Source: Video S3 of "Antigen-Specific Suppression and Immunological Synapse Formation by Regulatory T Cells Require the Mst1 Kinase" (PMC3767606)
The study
The authors compare regulatory T (Treg) cells from normal mice and mice lacking Mst1, testing how they suppress other T cells and how they contact antigen-presenting cells or artificial membranes that mimic them.

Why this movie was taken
It is the Mst1-/- member of a set that also films naïve T cells and normal Treg cells. Live Foxp3+ OT-II Treg cells (T cell receptor specific for an ovalbumin peptide), sorted by a Foxp3-GFP reporter, were placed on a glass-supported lipid bilayer carrying OVA peptide/I-Ab (peptide-MHC, the antigen), the adhesion ligand ICAM-1 and CD80. Four panels: upper left, DIC; upper right, Alexa488 peptide-MHC (green, epi-illumination); lower left, interference reflection (IRM), where close contact with the bilayer normally looks dark; lower right, merge of peptide-MHC (green) and ICAM-1-Cy3 (red, TIRF). The printed clock runs from 45:56 to 68:55, apparently min:s, about 69 s per frame if evenly spaced; its zero point is not stated. Scale bar 5 µm.

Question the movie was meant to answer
How do Treg cells lacking Mst1 behave on this bilayer, and how are contact, peptide-MHC and ICAM-1 arranged beneath them over time?

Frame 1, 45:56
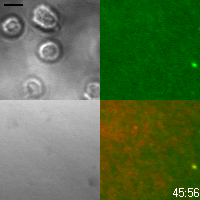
The Treg cells here face a flat stand-in for an antigen-presenting cell: a fluid bilayer in which OVA peptide-MHC, ICAM-1 and CD80 can diffuse and be gathered by receptors. In T cells generally, T cell receptor signalling activates the integrin LFA-1, which grips ICAM-1. The cell spreads, and actin flow sweeps engaged peptide-MHC inward to a central cluster surrounded by an ICAM-1 ring, forming the immunological synapse. Mst1, a Hippo-family kinase, is linked in other lymphocyte work to LFA-1 activation and trafficking, so its loss tests whether Treg cells can still adhere and sort these ligands.

At this point the five cells in view, one cut off by the field edge, have settled near the bilayer but have not built synapses. Most are compact and round, while one is elongated with a small protrusion, so it may be polarised. IRM shows only faint smudges near some cells, slightly darker by the lower-right one, suggesting at most small or loose contacts. Peptide-MHC is nearly even, and ICAM-1 is patchy without a ring. The bright peptide-MHC spot lies just outside that lower-right cell and is probably an aggregate in the bilayer. With the clock's zero unstated, these cells could be newly arrived or failing to attach.

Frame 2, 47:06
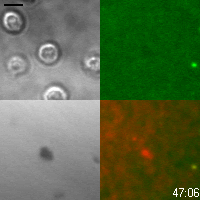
The central Treg cell has attached within about 70 s: a close-contact patch 3-4 µm across appears in IRM beneath it, where there was almost none before. ICAM-1 is concentrated in the same place, so LFA-1 on this cell is probably binding and trapping the mobile ligand. Loss of Mst1 therefore does not abolish adhesion in this cell. However, the ICAM-1 forms a compact, elongated patch rather than a ring. Peptide-MHC is not gathered there; it is about 8% dimmer than its surroundings, which could mean that the tight contact slightly excludes it. The cell body stays round, so this is a small adhesive footprint, either an early stage or a stalled one, and not a sorted synapse.

The neighbours show only faint contacts. The elongated cell has left its place and others have changed position, consistent with weak anchorage, though drifting, crawling and newly arriving cells cannot be told apart at this interval. The bright peptide-MHC spot has stayed put while the cells around it changed, supporting a bilayer aggregate.

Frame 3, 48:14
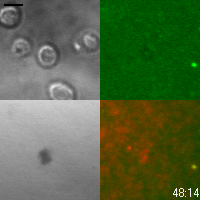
The central Treg cell keeps its hold on the bilayer but does not expand it. Its close contact is still only 3-4 µm across, and has changed from a slanted oval to a lobed patch, so the membrane is probably detaching at some points and reattaching at others. ICAM-1 beneath it is weaker and broken into small clusters, suggesting that fewer LFA-1 bonds are held or that they are turning over. With no ring, no peptide-MHC enrichment and little spreading, the cell looks closer to stalled than to building a synapse, though about a minute is short for judging that.

Its neighbours remain poorly anchored. The faint contacts near the right-hand and lower cells have gone, and the surrounding cells have shifted by about 2-6 µm, if they are the same cells. Their shifts share a rough direction while the peptide-MHC aggregate stays fixed, which favours passive drift over crawling without proving it. The central cell barely moved, so even this small adhesion seems enough to hold it.

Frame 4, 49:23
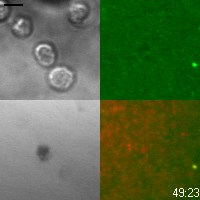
The central Treg cell is still held by one small adhesion, and cell and adhesion are moving together rather than growing. Its close contact stays about 3-4 µm across, has become more compact, and lies roughly 1 µm from its last position, and the cell body has shifted about as far in a similar direction. Contact is therefore probably being lost on one side and remade on the other, so the cell takes a short step without spreading. The ICAM-1 beneath it is now a faint patch that roughly followed the contact, so close apposition persists although little ligand is gathered; LFA-1 bonds may be few or short-lived. Peptide-MHC shows no central cluster.

The lower cell has come to lie beside the central one, with only a faint IRM shadow, and the upper-right cell also makes only a faint contact. If these are the same cells, the neighbours moved about 3-8 µm in a broadly shared direction, again favouring drift of poorly anchored cells.

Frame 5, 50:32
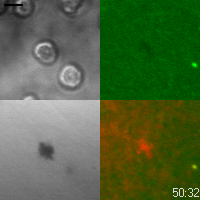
The central Treg cell has strengthened its adhesion again: ICAM-1 beneath it, only a faint patch a minute ago, is now a bright, irregular cluster, while the surrounding ICAM-1 changed little. LFA-1 is probably engaging and trapping more ligand. The close contact has darkened and enlarged slightly, to about 4-5 µm, with angular edges that suggest small local extensions or retractions. The earlier ICAM-1 loss was therefore reversible, so this adhesion fluctuates rather than steadily failing. It is still not a synapse: ICAM-1 fills the middle instead of forming a ring, peptide-MHC there is about 10% dimmer than its surroundings rather than gathered, and the cell body remains round.

The lower cell has separated from its neighbour by shifting about 2.5 µm, and its faint IRM shadow moved with it, so it stays near the bilayer without a firm hold. The upper cells, if the same, moved about 3-5 µm, but sideways directions now differ, so uniform drift alone explains the motion less well.

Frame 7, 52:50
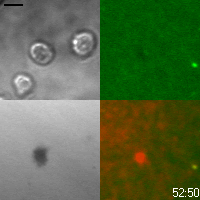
The central Treg cell is keeping its ICAM-1 adhesion while moving it across the bilayer. The ICAM-1 has gathered from an irregular cluster into a compact, round patch about 3 µm wide, shifted almost 3 µm. Its close contact moved about 2 µm the same way and the cell body only about 1 µm, so the strongest adhesion has travelled from one side of the contact to the other. The cell is probably making new LFA-1 bonds on one side and releasing them on the other. The other cells moved a different way, so passive drift explains this poorly. A faint peptide-MHC dimming moves with the contact, suggesting slight exclusion, though an optical effect is possible; no central cluster or ICAM-1 ring forms.

Midway, the ICAM-1 looked weak, but the fixed aggregate blurred too, so focus was probably lost; earlier ICAM-1 swings may also partly reflect focus rather than bond turnover.

The neighbours, with little or no contact, move several micrometres in a broadly shared direction, favouring drift again. One is tapered, so it may be polarised.

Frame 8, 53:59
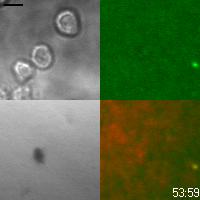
The central Treg cell is losing its grip on ICAM-1 while keeping a smaller close contact. The compact ICAM-1 patch has faded within about 70 s to a thin, faint streak no brighter than patches elsewhere in the bilayer, and the contact has shrunk from about 4-5 µm to 3-4 µm long. The peptide-MHC aggregate stays fairly sharp, so defocus explains this poorly. More likely, LFA-1 bonds released and the mobile ICAM-1 diffused away, which strengthens the case that at least some earlier swings were real turnover. The cell still holds its place, shifting only about 1 µm, with no ring or central peptide-MHC cluster.

The neighbours remain unanchored. The tapered cell keeps its shape as it moves about 3.5 µm to lie against or very near the central cell, and the upper cell, if the same, moves about 7 µm in a broadly similar direction, again favouring drift. A granular, irregular cell, possibly dying, appears below them; it and the upper cell show only faint IRM shadows.

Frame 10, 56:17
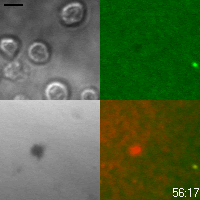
The central Treg cell rebuilds its ICAM-1 cluster, so the loss in the last note was a pause and not detachment. A small bright focus appears first, then the ICAM-1 gathers within about 70 s into a strong, compact patch about 3 µm wide, while the bilayer aggregate stays comparably sharp. LFA-1 is therefore probably re-engaging and trapping mobile ICAM-1 again. The close contact has become rounder and then lobed, about 3-4 µm across, and has moved only about 1 µm along with the cell body. Peptide-MHC dims more clearly over its core again, supporting slight exclusion, though an optical effect is still possible. A barely brighter point at the edge of the contact, opposite the densest ICAM-1, could be a little captured peptide-MHC but is close to noise. The cell is cycling its adhesion without spreading or ring formation.

The tapered cell separates from it and moves about 7 µm, mostly in the second minute, so any touch formed no lasting bond. The upper cell reverses sideways and then diverges from the tapered cell, despite a shared overall direction, so drift alone may not explain both. Incoming round cells show no clear contact.

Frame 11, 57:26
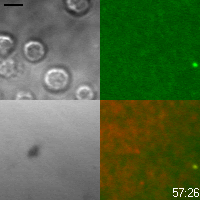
The central Treg cell lets go of ICAM-1 again and, as it steps on, a faint peptide-MHC cluster shows just behind it. Within about 70 s the strong ICAM-1 patch has dispersed, leaving one small focus near the edge of the contact facing away from the cell's shift. The bilayer aggregate stays sharp, so defocus is unlikely and the second loss supports repeated engagement and release. The peptide-MHC cluster, about 14% brighter than its surroundings, lies on that same trailing side, about 1 µm outside the contact, on bilayer that the contact covered until now. T cell receptors probably gathered a little antigen there and the cell moved off it; captured antigen left in shed membrane is possible, since crawling human T cells leave T cell receptor-bearing vesicles behind [PMC6748831].

Close contact persists, but has shrunk to an oval about 3-4 µm long, so the membrane can stay near the bilayer with little ICAM-1 gathered. Peptide-MHC dimming under it is weaker but not clearly gone.

The cell and its contact moved about 1 µm, much like the tapered and granular cells beside it, so drift may be dragging a loosely tethered cell. A large round neighbour moved about 3.5 µm into full view and still shows no IRM contact.

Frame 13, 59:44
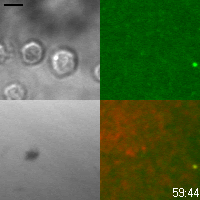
The central Treg cell is probing the bilayer and stepping across it, away from the peptide-MHC it gathered. At 58:35 its close contact sends out a narrow tongue, reaching 5-6 µm in length, with a small ICAM-1 focus in the tongue. By 59:44 this has condensed into an oval about 4 µm long, displaced roughly 1 µm toward the tongue, so the cell probably made new contact ahead and released it behind. The cell body shifts the same way while nearby cells move roughly the opposite way, which weakens the last note's idea that drift was dragging it.

The faint peptide-MHC cluster stays fixed, now about 18% above its surroundings and over 1 µm outside the contact. It has not moved with the cell, so it is probably antigen left on the bilayer and not signal from the cell body.

ICAM-1 is partly regained as a small cluster over the contact, with a second focus near the cell margin on the trailing side, beside the peptide-MHC cluster. LFA-1 engagement is probably resuming, more weakly than at 56:17, without a ring.

The large neighbour becomes irregular and angular as it moves, mostly after 58:35, without close contact. Neighbouring paths diverge sideways, so drift may not be their only motion.

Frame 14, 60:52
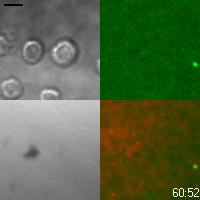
The central Treg cell keeps reshaping its adhesion without enlarging its hold much. The close contact changes from an oval to a three-cornered patch about 4 µm across, with one new lobe and a short tail, so the membrane is probably advancing at some points while a trailing point stays attached. The cell body shifts only about 0.5 µm. ICAM-1 has not rebuilt into a strong patch: a small cluster remains on one flank and a focus lies near the new lobe, with a dim gap between them under the tight contact. Peptide-MHC is perhaps slightly dim there too, which hints at exclusion of both ligands, but this is not a ring or a sorted synapse.

The neighbours move about 1.5-2.5 µm in a shared direction, again favouring drift, which may also tug the central cell, since its lobe points the same way. The large neighbour has become rounder without gaining contact. A lower neighbour now has a faint IRM smudge and a small ICAM-1 spot beneath it, possibly a first, weak engagement.

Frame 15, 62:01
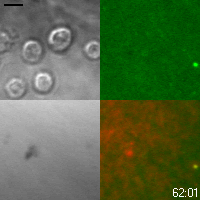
The central Treg cell narrows its contact toward its remaining adhesion. The lobe away from the ICAM-1 cluster has thinned, leaving a slanted and less dark contact about 4 µm long. The cluster has stayed almost in place and become brighter and larger; it straddles the contact's flank instead of lying at its centre. LFA-1 there is probably trapping more ligand while poorly bonded membrane detaches. A smaller ICAM-1 focus sits at the contact's other end. Peptide-MHC is still about 7% dimmer under the contact, so the hinted exclusion continues, and the faint peptide-MHC cluster remains fixed almost 2 µm outside it, so the cell has gathered no new one.

This small hold anchors the cell: its body barely moves, while the large, right-hand and lower-middle neighbours shift about 4 µm in a shared direction, consistent with drift. The lower-left cell has lost its IRM smudge and ICAM-1 spot, so any engagement there was brief. It moves only about 1 µm in another direction, so a weak tether remains possible.

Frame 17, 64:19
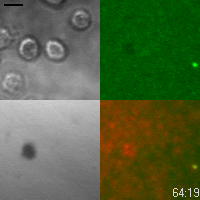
The central Treg cell now makes its darkest, most continuous close contact of the recent frames. The slanted, uneven footprint first condenses to a compact oval. By 64:19 it is a solid, rounded patch about 4-4.5 µm across, so membrane that was only partly attached is probably now held firmly.

ICAM-1 does not simply build on the last cluster. It falls to faint foci at 63:10, with the bilayer aggregate still sharp, then returns as a broader, dimmer patch filling the contact, with one brighter focus near its edge. LFA-1 has probably released and is re-engaging over a wider area. Peptide-MHC under the same patch is about 10% dimmer, which supports slight exclusion without ruling out an optical effect. The old peptide-MHC cluster stays where it was, about 2 µm outside the contact, and no new cluster or ICAM-1 ring forms beneath the cell, which spreads little.

The cell moves only about 1 µm while the large, right-hand and lower-middle neighbours travel about 9-11 µm in a broadly shared direction, favouring drift. The lower-middle cell passes close against it without lasting attachment.

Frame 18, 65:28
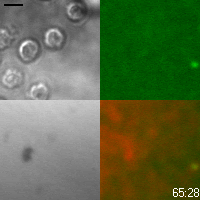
The central Treg cell is probably loosening the firm contact it had just made. The close contact shrinks from a solid patch about 4-4.5 µm across to a paler, notched one about 3 by 4 µm, and its centre shifts nearly 1 µm while the cell body hardly moves, so membrane has probably peeled off on one side while the rest holds.

ICAM-1 no longer fills the contact. It now appears as a diffuse streak whose brightest end overlaps the contact's edge and whose tail runs beyond it. The bilayer aggregate has blurred, so defocus may account for some of the ICAM-1 spread and for the shallower peptide-MHC dimming; neither is good evidence of LFA-1 release. The fixed peptide-MHC cluster outside the contact is blurred too. No ring or new peptide-MHC cluster is visible beneath the cell.

The lower-middle neighbour moves away by about 3 µm, and the right-hand one travels a similar distance in much the same direction, again favouring drift. Faint IRM smudges beneath the lower-middle cell and a newly arrived, notched cell suggest loose apposition at most.

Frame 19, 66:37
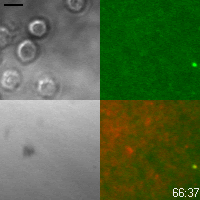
The central Treg cell keeps a loosened hold on the bilayer. Focus has recovered, since the fixed aggregate is sharp again, so the last ICAM-1 streak was probably largely blur. In place of the broad patch at 64:19, ICAM-1 now forms one compact focus about 2 µm across, within a paler, squarer contact about 3 µm wide. Fewer LFA-1 bonds probably remain, gathered at one site, which supports real loosening. The contact shifts almost 1 µm while the body moves about 0.5 µm another way and becomes slightly egg-shaped, so the cell is probably remaking its footing under mild tension. Peptide-MHC is still about 8% dimmer beneath it, even though the contact is now pale, so this dimming does not need the tightest grip. There is no ICAM-1 ring and no new peptide-MHC cluster under the cell.

The lower-middle neighbour, if the same, travels about 5 µm to lie against or very near the central cell, with only a faint IRM smudge. The notched cell moves over 2 µm, diverging sideways, and loses its smudge. Drift alone may not explain both paths, but neither cell gains firm contact.

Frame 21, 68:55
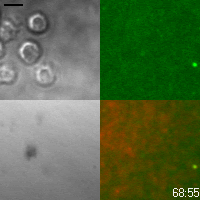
The central Treg cell runs one more cycle of gripping and releasing. By 67:46 its close contact has darkened and widened to about 4 µm, and ICAM-1 has gathered beneath it into a bright, lobed cluster, so LFA-1 is probably re-engaging. By 68:55 ICAM-1 is only a faint streak and the contact is smaller and paler but still present. Peptide-MHC stays 8-9% dimmer beneath it in both frames, so this dimming does not follow ICAM-1 closely. The aggregate stays sharp in peptide-MHC, but ICAM-1 looks smoother across the bilayer, so TIRF focus may exaggerate the release.

The cell against it moves off by about 2 µm, so that contact formed no lasting bond. Neighbours shift at different times and partly reverse, so steady drift alone does not fit; none gains firm contact.

Over 23 minutes, this Mst1-lacking cell holds on and renews its adhesion without spreading or an ICAM-1 ring. Its only visible antigen gathering is the faint peptide-MHC cluster it left behind, still fixed about 2 µm from the contact. The normal Treg cell filmed in the same set makes a contact about twice as large and a much brighter peptide-MHC cluster, then also crawls off it. That fits weaker adhesion and antigen capture without Mst1, but it compares single cells at different clock times.

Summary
A Treg cell meeting antigen on a membrane would be expected to use LFA-1 to grip ICAM-1, spread, and sort engaged peptide-MHC inside an ICAM-1 ring. Here one Mst1-/- cell gets only partway. It has almost no close contact at 45:56, attaches by 47:06, and then keeps a contact of mostly 3-5 µm to the end.

ICAM-1 beneath it gathers and disperses repeatedly: strong at 47:06, 50:32, 52:50, 56:17 and 67:46, and weak at 53:59, 57:26, 63:10 and 68:55. LFA-1 bonds are probably forming and releasing, although focus shifts distort some frames. The contact also changes shape, sending out a tongue at 58:35, narrowing toward its ICAM-1 cluster at 62:01 and filling in at 64:19. As the cell steps on, a faint peptide-MHC cluster appears on bilayer its contact has just left (57:26) and stays fixed to the end. The cell body stays roundish and ends about 5 µm from its start. Neighbouring cells shift by several micrometres between frames and show only faint contacts.

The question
The movie answers this partly. It shows clearly that one Mst1-/- Treg cell can attach and hold on for over 20 minutes, with a small, changing contact and compact or patchy ICAM-1. No ICAM-1 ring forms, spreading is minimal, and the only visible peptide-MHC gathering is the small cluster, about 15-18% above background, left outside the contact. Other cells barely adhere, so most cells in this field hold poorly.

The normal Treg movie gives a contrast. That cell's contact is about twice as large in area (median 22 against 9.5 µm²). Peptide-MHC gathers beneath it within about 1-2 min of contact, reaching about 57% above background beside or inside strong ICAM-1, before the cell crawls off and leaves the cluster. Weaker adhesion and antigen capture without Mst1 fit related work, in which T cells lacking Mst1 and Mst2 had less high-affinity LFA-1 binding and no central cluster [PMC5376635]. These are single cells filmed on different bilayers at different clock times, so cause needs counts from many cells. The clock's zero is unstated, so earlier synapses or recent arrival cannot be excluded.

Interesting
1. Close contact outlasts ICAM-1 gathering (53:59, 57:26, 63:10, 68:55). LFA-1 bonds may cycle while a few bonds, or other receptors such as CD28 on CD80, hold the membrane. Moderately sure. Film faster with a focus reference, omit or block each ligand, and add Mn2+ to activate LFA-1.

2. The cell seems to gather a little peptide-MHC and leave it behind (57:26 onward), as the normal Treg cell does with a brighter cluster. Crawling human T cells leave T cell receptor-bearing vesicles on bilayers [PMC6748831], so shed receptor could hold the antigen here. Moderately sure of the cluster, unsure of its cause. Label the T cell receptor, use null peptide, and image the site after the cell leaves.

3. Peptide-MHC is about 5-10% dimmer under the contact in most sharp frames, whether ICAM-1 there is rich or poor. Neighbours without contact cast no such shade, so shading by a cell body is unlikely; exclusion by crowding, depletion by capture or another optical effect remain. Low to moderate confidence. Compare an inert lipid-anchored dye.

4. The adherent cell relocates without detaching, once against its neighbours' motion (58:35-59:44). It may walk by making contact ahead and releasing it behind, while drift also tugs it. Low to moderate confidence. Track actin and LFA-1 in a flow-free chamber with passive beads, with and without an actin inhibitor.

